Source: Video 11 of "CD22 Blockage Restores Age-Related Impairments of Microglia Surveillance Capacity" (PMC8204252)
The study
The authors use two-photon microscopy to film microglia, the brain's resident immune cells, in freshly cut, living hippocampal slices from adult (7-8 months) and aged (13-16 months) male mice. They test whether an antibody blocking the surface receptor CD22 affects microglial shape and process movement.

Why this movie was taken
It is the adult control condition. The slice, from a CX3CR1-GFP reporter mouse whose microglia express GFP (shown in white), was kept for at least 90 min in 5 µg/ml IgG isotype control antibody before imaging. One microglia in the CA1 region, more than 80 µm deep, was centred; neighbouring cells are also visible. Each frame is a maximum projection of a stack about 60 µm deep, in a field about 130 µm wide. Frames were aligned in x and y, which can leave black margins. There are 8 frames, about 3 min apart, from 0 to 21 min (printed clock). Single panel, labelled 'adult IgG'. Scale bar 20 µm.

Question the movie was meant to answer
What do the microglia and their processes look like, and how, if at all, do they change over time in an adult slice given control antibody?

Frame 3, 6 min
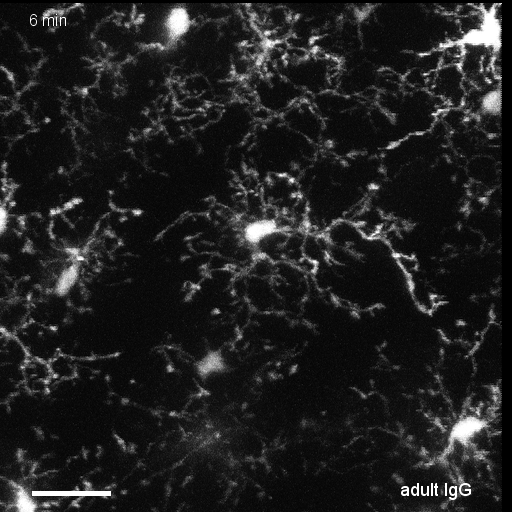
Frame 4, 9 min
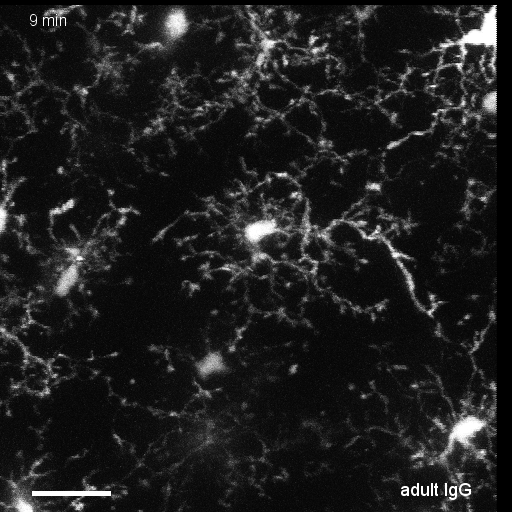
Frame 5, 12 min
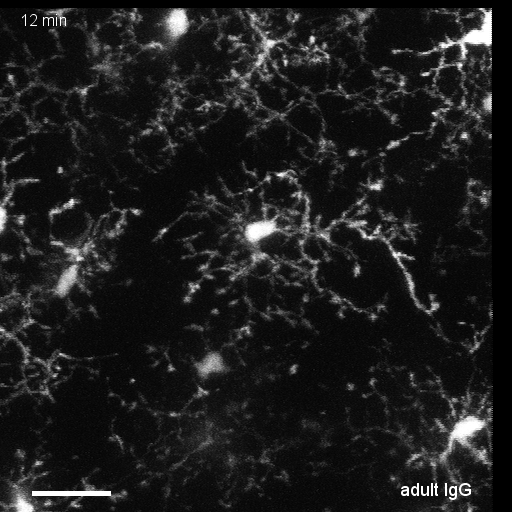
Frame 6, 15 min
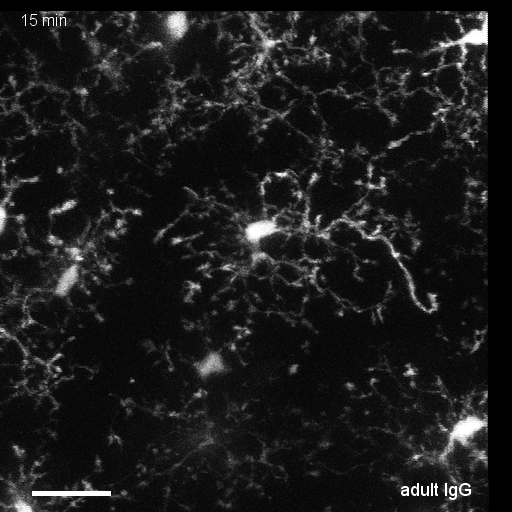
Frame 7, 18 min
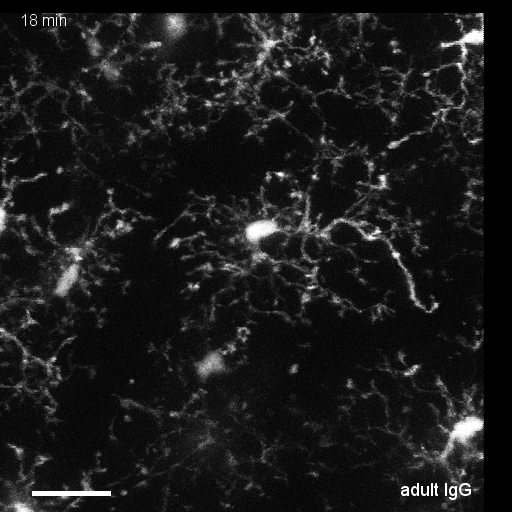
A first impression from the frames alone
One process ending cycles between a compact bulb and several arms while its attachment point stays almost fixed. The frames show the ending rounding into a bulb (6-9 min) behind a thinned neck, turning spiky (12 min), opening into arms (15 min), gathering one arm into a knob (18 min) and splitting into short parallel fingers (21 min). The node where these arms arise shifts little, so the ending neither advances nor withdraws as a whole. Whole-process extension and retraction, or filopodia on a stable branch, are the usual descriptions of surveillance. An anchored ending that stores cytoplasm in a bulb and then spends it on new arms would be a third mode, with a period of roughly 9-12 min. Storage and anchoring are inference; this is one ending, and only about one cycle is seen.

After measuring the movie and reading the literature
Microglial ending swells, then sprouts arms, staying put
One tip of a resting microglial branch swelled into a bulb and then opened into several arms without moving away; the bulb emptied as the arms grew, but the ending as a whole kept gaining signal and no repeating cycle was seen.

Microglia survey the brain by moving fine branches. The first reader proposed that one branch ending in this control slice works differently: anchored in place, it stores cytoplasm in a bulb and spends it on new arms, over and over. This rests on one ending, and the raw stacks that would test volume and ownership of arms are not available.

The pictures bear out the shapes. A faint tip becomes a compact bulb at 6-9 min, turns spiky at 12 min, carries arms at 15 min, a knob at 18 min and two parallel bars at 21 min. The node stays within about 2 µm in all eight frames, and solidity falls from 0.94 to 0.59.

The idea behind it holds only in part. Signal inside the bulb's 9-min outline falls by half, from 17.0 to 8.3 thousand units between 12 and 21 min, as the arms grow, and in one step loss and gain nearly balance. That is what spending a store would look like. But the arms gain 17.4, twice what the bulb loses, and the ending's total rises in all seven steps, even with the upper arm left out, while the rest of the cell dims by a fifth. So inflow continues, and the bulb can supply at most half. No second bulb follows: there is no cycle and no period.

Is the order special? I counted persistent bulbs that open while gaining signal in six films, then reversed each film. Counts were alike, for example 8 and 9 here, 6 and 5 in untreated tissue, 17 and 16 in vivo; reversed counts were higher in three films and lower in three. The search finds the target but has many false hits, so a small bias could be missed. Similar reshaping near a fixed point is visible in untreated tissue.

The best reading is ordinary surveillance by a tip on a stable node that was gaining material. Tips in such slices move about 2.4 µm per minute, so short arms may come and go between 3-minute frames. A local attractant is possible: bulbous tips are known at ATP sources and active neurons, and the gain here is in the top 2% of the field. Some arms may belong to a neighbour overlapping in projection, though no bright bridge was found.

The paper measures only whole-cell motion, area and branching, and reports bulbs only under ATP. Volumes imaged every 10-20 s over an hour would settle it.

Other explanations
1a. One-pass store: bulb material moves into the arms, as a substantial part of their growth. About 0.35, compatible with the main reading. For: bulb outline loses 8.7 while arms gain 17.4; near-balance in one step. Against: total rises in 7 of 7 steps, so the bulb supplies at most half overall; loss from the outline may be a shift of the bulb into the right arm (knob at 18 min).
1b. A repeating store-and-spend cycle, a third surveillance mode with a 9-12 min period: about 0.04. Against: 0 second bulbs, no order bias in reversed films.
2. Local target response or contact: about 0.12. For: sustained gain at a fixed spot; bulbous tips form at ATP sources and active neurons; ATP gives bulbs in this paper. Against: no target label.
3. Overlap of processes from different cells or depths: about 0.25 for some arms. For: a fine process descends from the neighbour's tip at 3-12 min and the upper arm at 15-18 min lies along the line to it. Against: joins that tip only at 16-24 grey against about 17 background, while the node stays joined to its own branch at 30-52; the rise remains with the upper arm left out.
4. Depth shift, bleaching or scan motion as full cause: about 0.05. Edge cells change brightness, suggesting some depth shift; the bars at 21 min may be partly motion. The change is local and the rest of the cell dims.

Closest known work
Nearest: PMC7982483 (opened), review: ATP abolishes filopodia, lengthens large processes and forms bulbous tips (Bernier et al.); zebrafish microglia form bulbous tips at active neurons with raised Rac (Li et al.); beta2 receptors inhibit bulbous tips (Stowell et al.). Same: bulbous and filopodial states of an ending. Differs: these are driven by a signal. What is left as new: one control-slice ending going from bulb to several arms at a nearly fixed node. Originals not opened.
PMC4634193 (opened): tips tracked every 45 s in hippocampal slices, about 2.4 µm/min, elongating and retracting; bulb-to-arms not in the passages found.
PMC12993954 (opened): Arp2/3 block gives swollen processes and blebbing tips; drug-induced.
PMC5237828 (opened): processes of one to four microglia converge on a point within minutes; resembles a possible meeting with the neighbour, but mostly studied after seizures.
PMC5783715 (opened): surveillance as extension and retraction; no bulb passage found.

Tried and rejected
My first draft said nothing is spent; the footprint test went against that, since the bulb outline halves as the arms grow, and the claim was narrowed. A first detector based on skeleton ends missed the target and crashed on grey-scale movies; its counts were dropped. The solidity-and-gain detector finds the target but has many false hits and also fires late in cytochalasin B (8 forward, 10 reversed), so it is used only for forward v reversed, and a small bias could be missed. Sub-windows of the drug films are not symmetric under reversal (ATP recovery 3 v 24), so even the totals for the two drug films are not a clean null. Contact with the neighbour's tip was tested and not shown. No period was fitted.

